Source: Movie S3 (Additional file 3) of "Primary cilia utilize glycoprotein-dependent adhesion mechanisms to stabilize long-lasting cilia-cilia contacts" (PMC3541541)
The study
The authors use fixed mouse retina and liver and cultured MDCK cells (dog kidney epithelium) to ask whether primary cilia physically interact with their surroundings, including with other cilia, and what the nature of any such interaction is.

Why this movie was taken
It is a representative long recording from the live-imaging set used to follow cilia of neighbouring cells over time. Polarised MDCK cells stably expressing SmoYFP, a fluorescent membrane protein used here to see cilia, were grown on a transwell filter and filmed in CO2-independent medium at 37°C; no drug treatment is mentioned. One panel: each frame is a maximum projection of a confocal z stack. The colours appear to be a false-colour intensity scale (dark purple low, white high) of the single YFP signal; this is not stated. Stacks were taken about every 13 min for about 65 h; the printed clock (hours:minutes) runs from 00:00 to 65:56. Scale bar 10 µm.

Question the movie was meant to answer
How do the primary cilia of nearby cells behave relative to one another over time, and if any meet, how long do they stay together?

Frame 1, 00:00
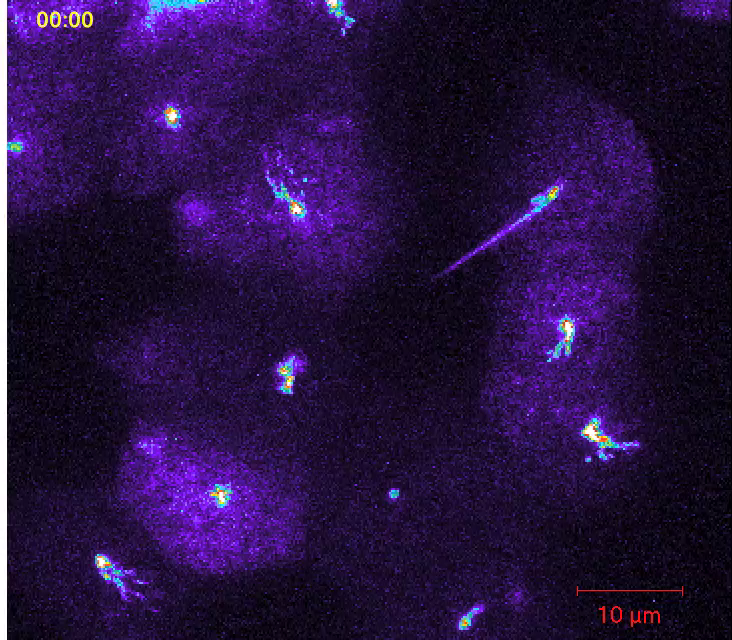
Each cell in this kidney epithelium grows one primary cilium from its free apical surface, a microtubule axoneme built on the mother centriole and sheathed in its own specialised membrane. In other work, primary cilia sense flow and signalling ligands, and each is usually treated as a solitary antenna. Smoothened is a signalling receptor that enters cilia, so SmoYFP concentrates in the ciliary membrane, while fainter signal across the cell outlines the stronger expressers. Cilia of dim cells may be missed. The recording asks whether neighbouring cilia can meet, and whether a meeting is a brush or a lasting attachment.

At the start the cilia mostly stand apart, roughly 10 µm or more from one another, with no clear bridge between cells. Many have a compact bright end, probably the anchored base, and a splayed far end. The splay probably records a free shaft swaying while the z stack was collected, rather than true branching. Compact spots are short cilia or upright ones seen end-on. One cilium instead extends straight for about 14 µm, beyond its own cell's haze, far enough to reach over a neighbour. Its unblurred shaft suggests it is steadied, but no partner is visible at its tip.

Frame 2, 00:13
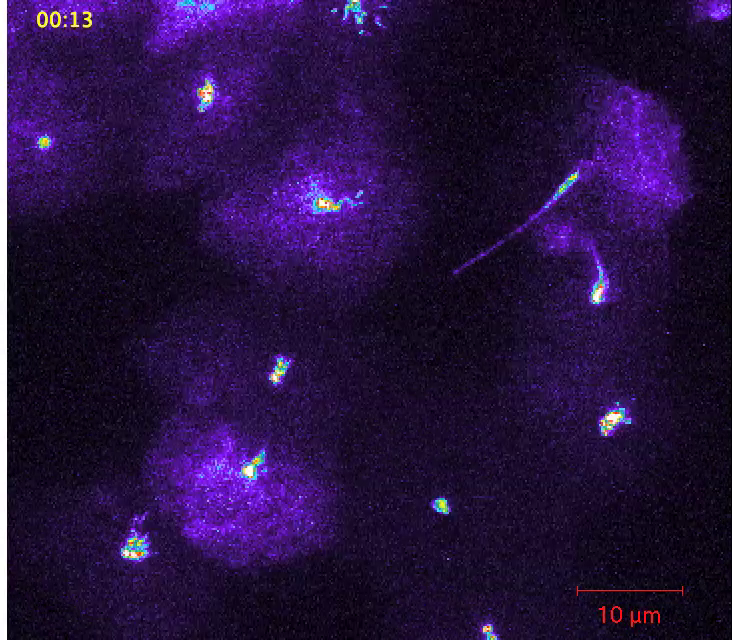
The free cilia swing about their anchors while the long one stays taut. Several splayed shafts change direction or fold into compact spots within 13 min, fitting a flexible axoneme bending on an elastic anchor. MDCK primary cilia are not known to beat, but the bending need not be purely passive, since actin activity in the cell cortex is thought to jostle the base of such cilia (PMC7105448). Most cilia also shift about 3 µm the same way, so that part is drift of the field or cell sheet rather than cilia seeking each other.

The long structure keeps its direction and roughly 15 µm length, with only a slight bend, which strengthens the idea that it is held at both ends. The earlier note called it one cilium, but its bright first 5 µm and much dimmer remainder could equally be a bright cilium joined to a weakly expressing neighbour's, or a drawn-out membrane thread.

The cilium of the cell below has reversed, its shaft now curving smoothly toward the long structure. It fades into a faint patch of membrane signal a few micrometres short, so they are close but contact is not shown.

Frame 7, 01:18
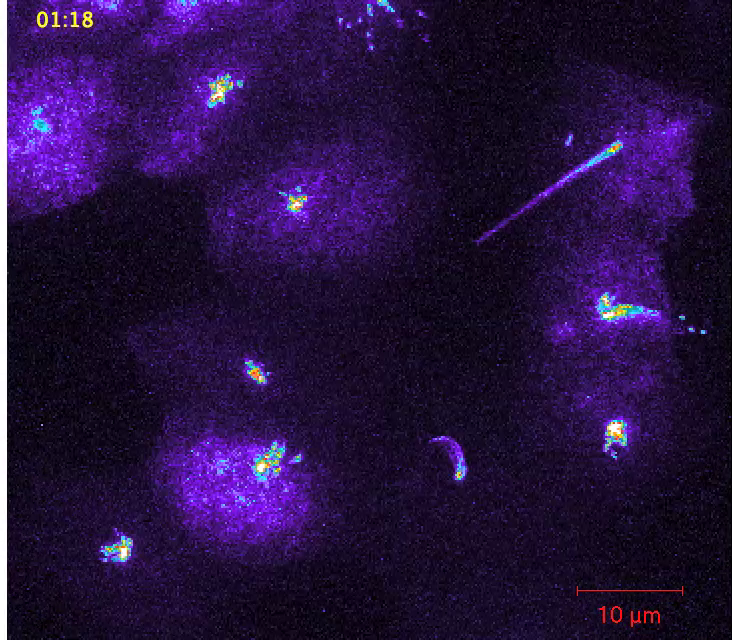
The long structure persists for over an hour while its free neighbours keep reorienting, so it is probably tethered rather than caught mid-swing. It stays straight and about 15-16 µm long as both ends shift a few micrometres. Its signal now fades smoothly from a bright end over the right-hand cell, with no sharp step, which weakens the case for a bright and a dim cilium joined partway. What holds the faint end is still unseen.

The cilium below swung away from it by 00:26, so its earlier approach was only a passing bend. From 00:52 to 01:05 it pointed across its cell's edge, in line with a beaded stretch ending in a bright spot about 9 µm from its base. This could be a brief tip contact with a dim neighbour's cilium, or one swaying shaft sampled in pieces. By 01:18 only faint dots remain.

Near the lower centre, a compact cilium has become a 5 µm curved shaft, most of it within 13 min; it probably tipped over rather than grew.

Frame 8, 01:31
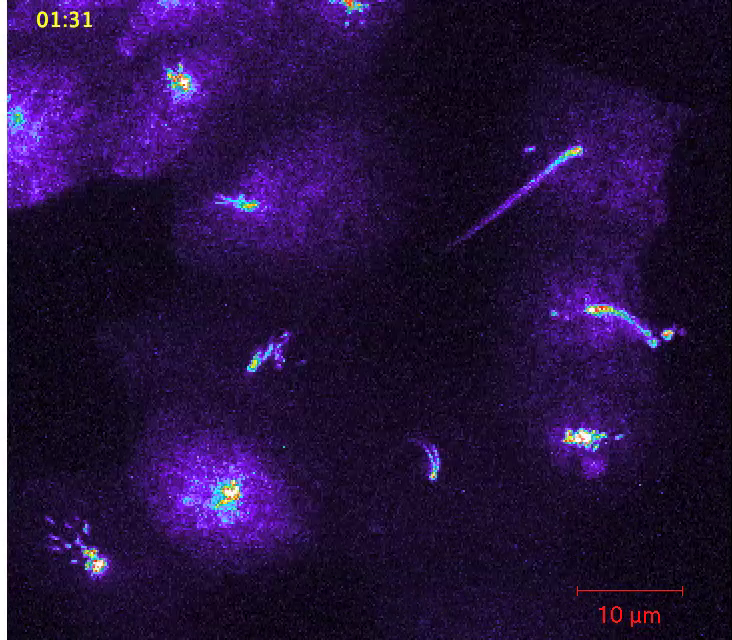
The cilium of the cell below the long structure has probably gained a tip support beyond its own cell. Its splayed outline at 01:18 has become one smooth arc, about 7 µm long, running across the cell's edge. The arc ends 1-2 µm from a compact spot, brighter than the arc's own tip, about where the faint dots lay once sheet drift is allowed for. This favours a neighbour's cilium as partner over one swaying shaft, since a bright base-like spot fits a second cilium seen partly end-on. A curled-up tip or a shed membrane bleb remains possible, and the small gap means contact is not proven.

The long structure still spans about 15 µm while the sheet shifts 2-4 µm. It now bends slightly near its bright end, consistent with flexing at the base as its attachment points move unequally. Free cilia elsewhere keep changing direction, and the one at lower left is smeared into fragments by its sway.

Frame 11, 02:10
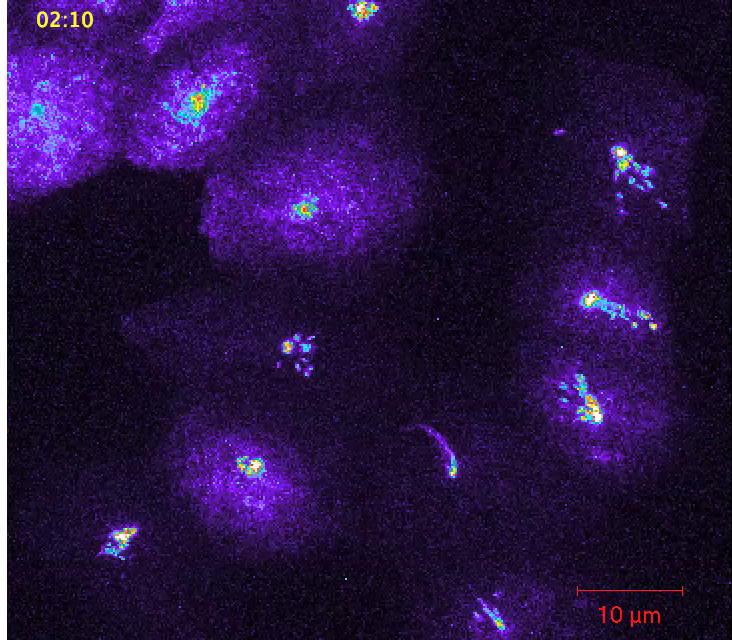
The long structure has lost its far-end hold. It was still straight at 01:44, though slightly shorter at about 13 µm, and by 01:57 it had become a short fan at its bright base, still splayed 5-7 µm at 02:10. A change from steady shaft to swaying cilium within one interval, after at least 1 h 44 min, fits a tether letting go. The missing length may be shaft now standing upright or an elastic membrane thread that retracted. No remnant marks the far attachment, so the partner remains unknown.

The cilium below reached the terminal spots at 01:44, but by 01:57 stood free, with a separate splayed group of spots about 13 µm from its base. This shows a second object beyond the cell edge, either a neighbour's cilium or a loose piece of membrane. However, bright dots again cap the swaying shaft at 02:10, so the 01:31 spot may have been its own tip, weakening that contact.

The lower-centre cilium has stayed smooth and lengthened to about 6 µm, perhaps tilting or newly steadied.

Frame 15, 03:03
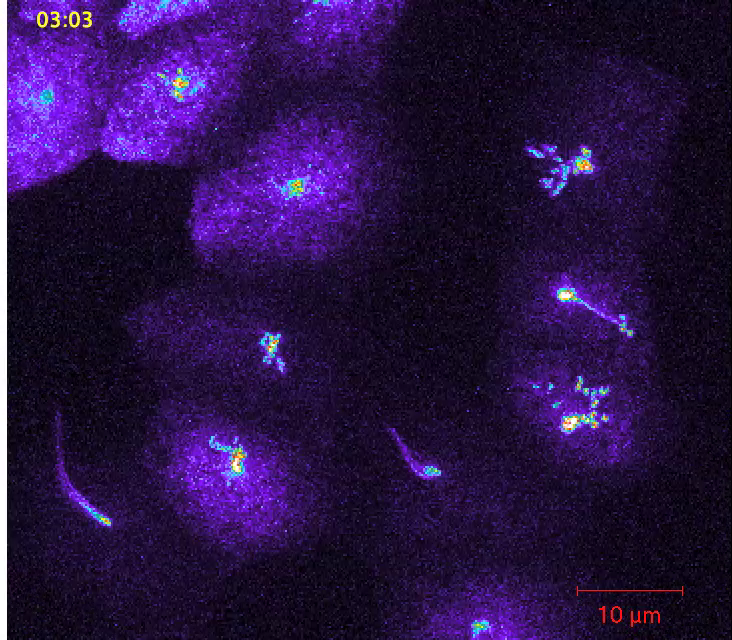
The lower-left cilium has probably gained a support along or at the tip of its shaft. It was a swaying fan at 02:24 and compact at 02:37, but by 02:50 it was a smooth arc of about 12 µm, nearly unchanged at 03:03. Switching within 13 min fits a free shaft being caught, not growth. Its dim far end shows no partner, so it may rest on the cell surface or hold an unlabelled cilium.

The middle right-hand cilium folded into a hairpin at 02:37, then straightened toward the separate spots beyond its cell edge. Those spots drew in from about 12 to 10 µm from its base, and by 03:03 only a beaded cap remained on its straight shaft, about 7 µm out. Contact is again plausible, since no separate spot is left. But a neighbour's anchored base should not vanish, so the spots are more likely a mobile membrane fragment than a second cilium.

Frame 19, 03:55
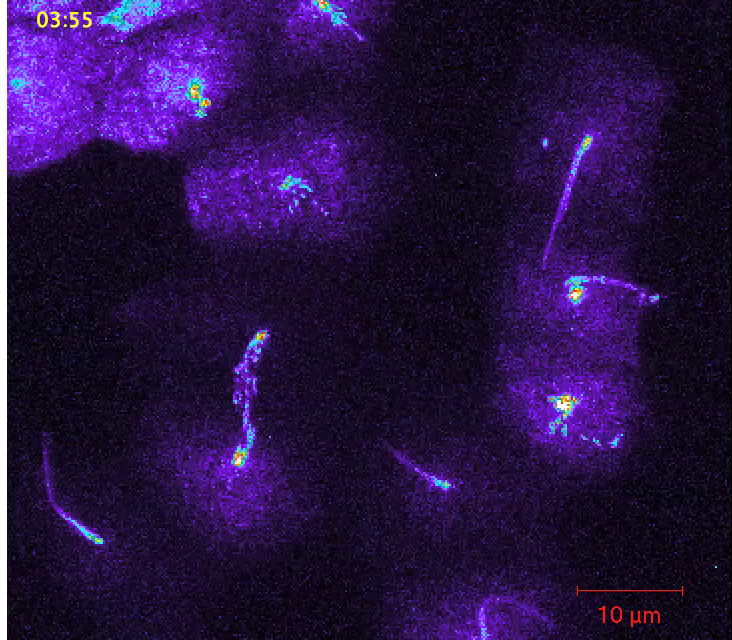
Two neighbouring cells have probably brought their cilia together, the best candidate so far for a cilium-to-cilium contact. The left-central cilium and that of the cell below were separate fans until 03:42, when the upper one splayed partly toward the lower. By 03:55 a continuous strand of about 12 µm links their bright bases. Two bright ends suit two cilia meeting better than one tethered shaft. Its ladder-like middle suggests the join still sways, and with one time point, overlap in projection remains possible.

The upper right-hand cilium, which earlier formed the long structure, is taut again, about 12 µm long but now reaching the cell below, where its tip stops near that cell's cilium without clear contact. Recovering this length within 13 min favours a long shaft that had stood upright, not a retracted thread.

The lower-left and lower-centre cilia stay smooth, fitting lasting support, and the bottom cilium has held an arc since 03:29.

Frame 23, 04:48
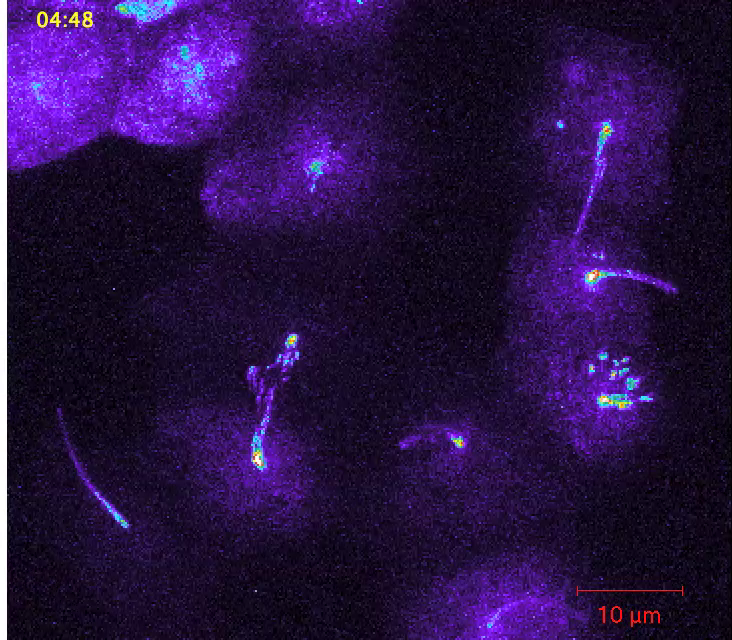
The two left-central neighbours have kept their cilia joined for at least 53 min, so chance overlap in projection now looks unlikely. A continuous or beaded path links their bright bases at every time point while free cilia, such as the lowest right-hand one, splay in changing directions. The join is flexible and slack: at 04:35 the pair buckled into a zigzag about 17 µm long between bases still about 12 µm apart, and by 04:48 its main kink had swung to the opposite side without parting. This fits two shafts adhering near their tips and moving together, probably through membrane contact, though the bond itself cannot be resolved.

The upper right-hand cilium swayed at 04:08, then pointed back toward the cell below from 04:21, stopping short of its cilium's base; any hold there is intermittent or unproven. The lower-left cilium stays smooth, but the lower-centre one hooked, shortened in projection and re-curved, which weakens my earlier suggestion that it had lasting support.

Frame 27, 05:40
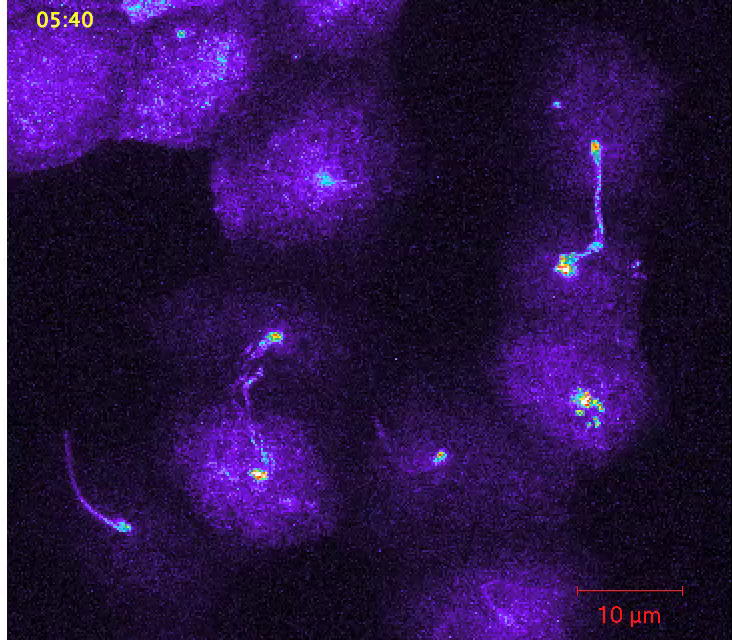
The left-central neighbours have now kept their cilia joined from 03:55 to 05:40, about 1 h 45 min, so this is an adhesion rather than a brush. Their shafts bend toward one side at 05:01 and swing to the other by 05:14, meeting at a sharp elbow that probably marks the bond, and they still do not part. Fluid or cell motion probably pushes them as a unit, each hinged at its own base.

A second pair has probably formed on the right. The upper cilium ended about 2 µm short of the lower one at 05:27; by 05:40 a continuous L-shaped path joins their bases through a bright elbow, and the lower shaft no longer points sideways. The dots near its former tip stay behind, favouring a separate membrane fragment over the shaft's own end. One time point cannot exclude overlap.

The lower-left cilium bows more as its ends draw closer, fitting support at both ends.

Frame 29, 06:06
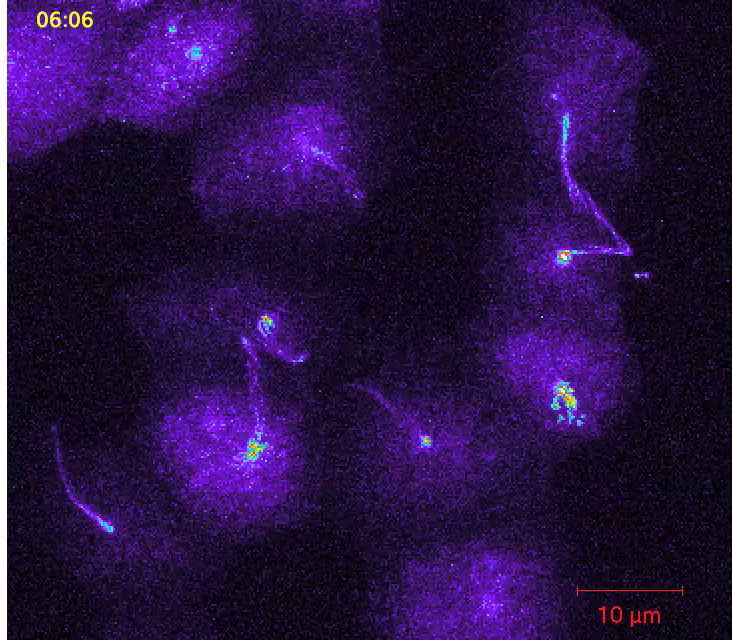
The second pair, on the right, now looks like a real attachment rather than overlap. Its two shafts stay linked at 05:53 despite a blurred, swaying middle. By 06:06 they form a sharp V, with about 14 µm of the upper cilium and 6 µm of the lower meeting at a pointed elbow carried to the cell's edge. Both shafts turning there together fits adhesion at or near the tips. The loose dots remain separate beyond the elbow, so they are not the joint.

The left-central pair looks apart at this one time point. At 05:53 a broken path still ran between their bases through an elbow swung far to one side. By 06:06 the lower shaft ends close to the upper cilium's base, while the upper shaft curves away the other way, leaving visible ends about 6 µm apart. This could be a release after about two hours, but a join moving while the z stack is collected would look just as broken, so one gap is not enough to call a separation.

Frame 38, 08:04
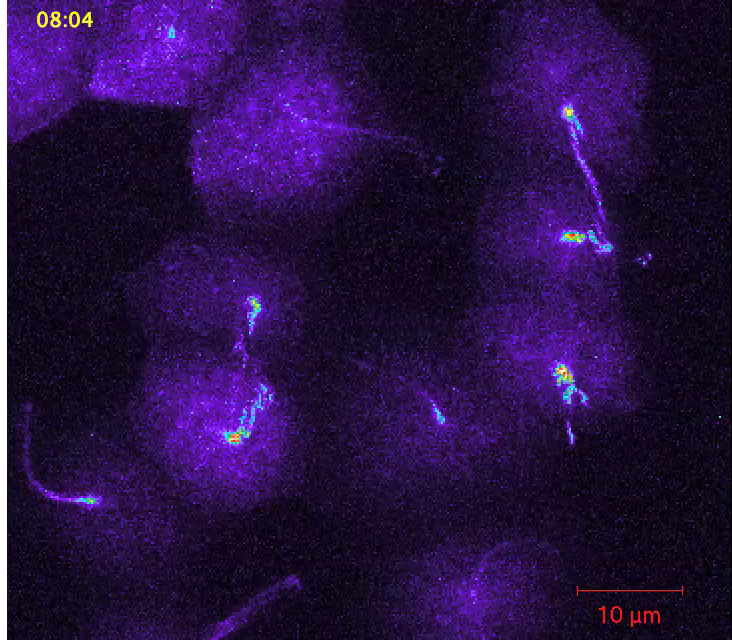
The left-central neighbours have probably stayed joined through the 06:06 gap. By 06:19 a zigzag path links their bases again, at 06:33 their shafts meet at an elbow swung toward the lower-centre cell, and at 07:25 and 07:51 they still converge as the kink changes sides. A join moving during the z stack explains the intervening breaks and the gap of about 3 µm at 08:04, though release and rapid re-binding remains possible.

At 06:33 the lower-centre cilium also reached that elbow, so three cilia may have touched. By 06:46 the pair had swung away from it, so this was probably a brush, unlike the pair's adhesion.

The right-hand pair has stayed associated for about 2 h 24 min since 05:40. Its upper shaft follows the lower one's reorientations, and their shared elbow re-forms after each blurred sway. The lowest right-hand cilium, by contrast, swung from pointing up at 07:25 to fragments trailing down at 07:51, as expected of a free shaft.

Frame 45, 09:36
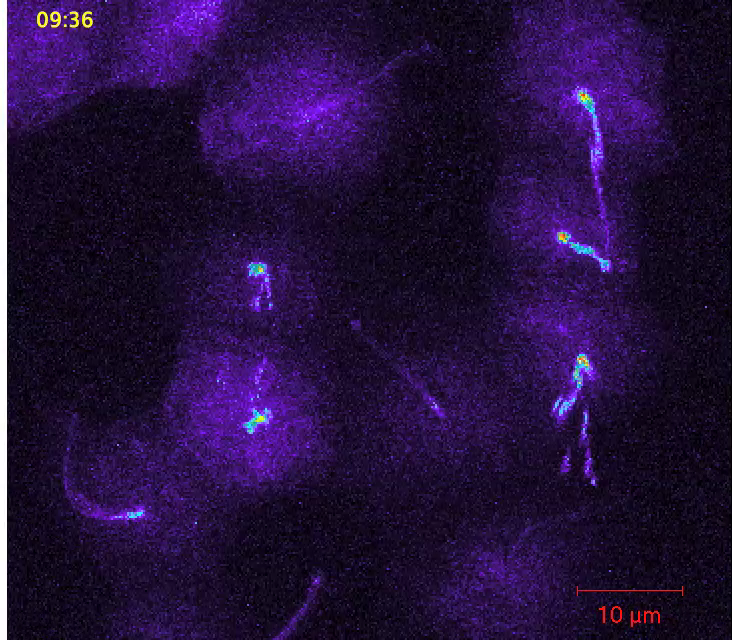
The right-hand neighbours have kept their cilia attached for almost 4 h, since 05:40. Their elbow moves as the lower cilium swings from sideways to downward by 08:44. At 09:10 the upper shaft is smeared into parallel strands that still converge on the elbow, and by 09:36 both shafts form a clean V, as expected if they pivot on a durable adhesion near their tips.

The left-central pair held through 08:44, its elbow swinging twice to one side around a straight link at 08:30. From 09:10 the shafts fray, and by 09:23 they are separate fans. At 09:36 about 4 µm separates them, while their bases have moved from about 12 to 14 µm apart. This may be a release after about 5 h, but the gap at 06:06 closed within one interval, so a moving join is as likely.

The upper-middle cell's dim cilium stayed smooth while swinging from downward to upward, so my reading of smoothness as support was too strong. The lower-centre cilium's straight, roughly 12 µm shaft with a spot at its tip since about 09:10 is therefore only suggestive of tethering.

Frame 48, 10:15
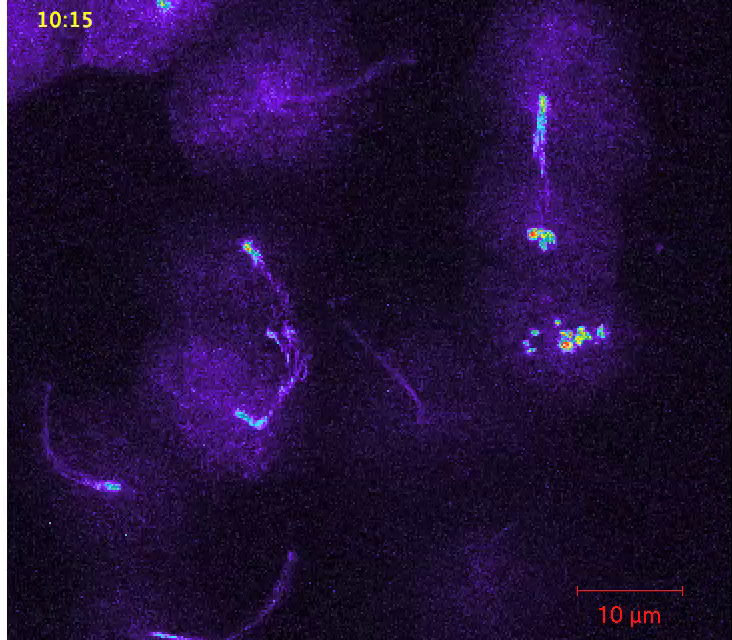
The left-central neighbours' cilia are linked again, so the gap at 09:36 was brief. A faint beaded path rejoins their bases by 09:49, and by 10:15 both shafts bow sideways into one arc about 20 µm long, frayed where the join probably sways. Their bases are now about 16 µm apart, so the pair still has slack, and simple overstretching is unlikely to have caused the earlier gap. Association has therefore lasted over 6 h; brief release and rebinding cannot be excluded.

The right-hand pair stays attached, now about 4 h 35 min. At 09:49 its elbow swung outward, with the shafts spanning about 16 and 10 µm, then returned by 10:02. The lower shaft's projected length doubled and then shrank within two intervals, so it was tilting rather than growing. By 10:15 the upper shaft reaches the now-compact lower cilium, as if both had swung inward together. The lowest right-hand cilium flails separately, from downward to sideways fragments, so the partners' coordinated movement still supports adhesion.

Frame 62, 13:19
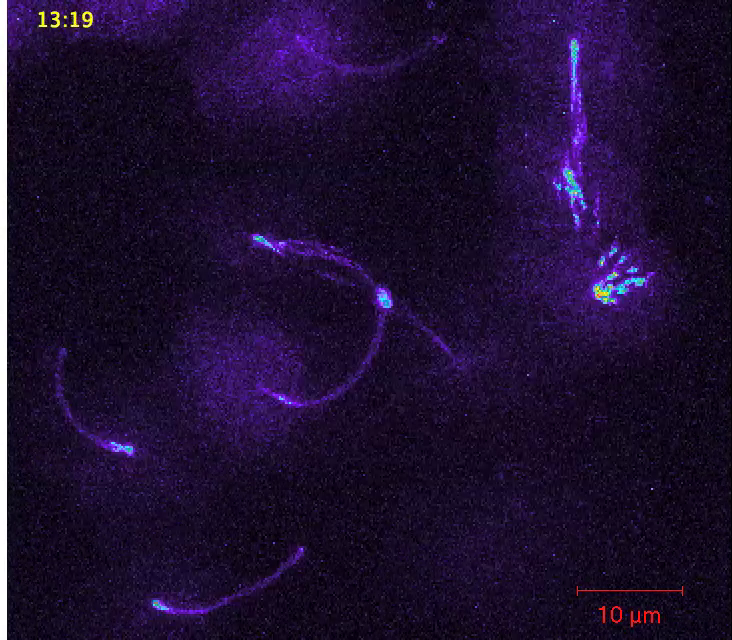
Three neighbouring cells have probably joined their cilia at one shared point. The left-central pair looked apart at 10:41 and 11:34 but was linked between and again at 11:47, so the join either blurs or rebinds within minutes. At 12:00 the lower-centre cilium's tip meets the lower partner's shaft about 6 µm short of the pair's bright junction. By 12:13 all three converge on a node that holds through 13:19, over an hour, unlike the brief touch at 06:33. Contact made first along a shaft and then gathered at one point suggests the bond can slide or extend. The lower partner's shaft is now a smooth arc, as expected if the node steadies it. The node is a compact bright spot; overlapping tip membranes probably add their SmoYFP signals, though receptor build-up or a trapped membrane fragment would look similar.

The right-hand pair has come apart after about 5 h 40 min. Already at 10:55 the middle cilium reaches out about 13 µm, apparently alone, beside a short upper one. They meet again in a V at 11:21, but from 11:34 they move independently. The upper shaft lines up with the middle one at 12:52, both are free fans at 13:06, and they line up again at 13:19, so any rebinding so far is brief or unproven.

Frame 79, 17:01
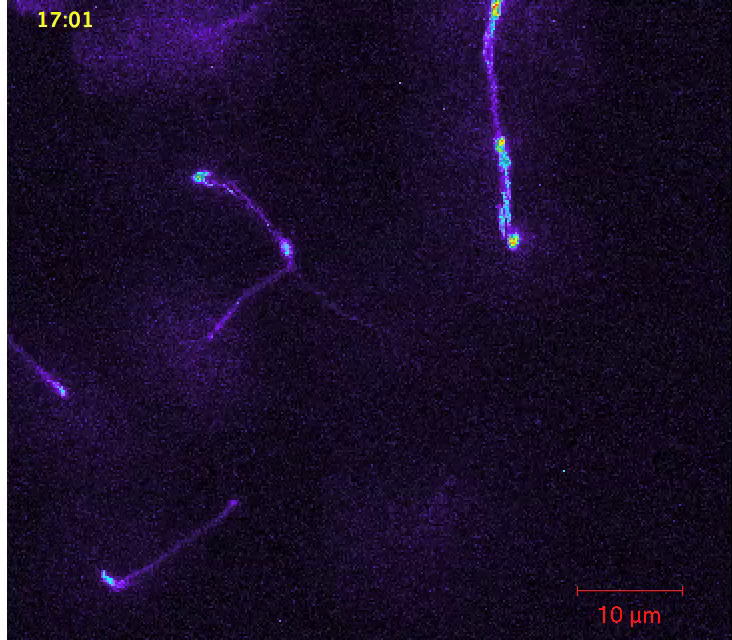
Three cells on the right have probably linked their cilia into a chain, while the left-central trio stays joined. At 13:19 the lowest right-hand cilium was still a free fan. At 13:32 smeared strands already bridge its base and the middle cilium, and by 13:45 a bent path joins them. The link then persists while its bend straightens, reverses and straightens again. Over 3 h of association favours adhesion over overlap. The upper shaft, even when smeared at 13:58, still converges on the middle cilium, so those two have rebound as well, although their contact point is hidden.

The left-central node has now lasted almost 5 h. At 15:17 it swung close to the lower cell, then back out, carrying all three shafts. At 17:01 the bright spot sits about 2 µm from the fork, so summed signal from three crossing membranes is not enough; it may mark tips lying side by side, or a swollen tip.

The bottom-left cilium, which entered the field around 08:00 and is not the arc seen earlier near the lower centre, reverses its bend. Its tip stays about 13-14 µm from its base, which suggests tethering to an unseen partner.

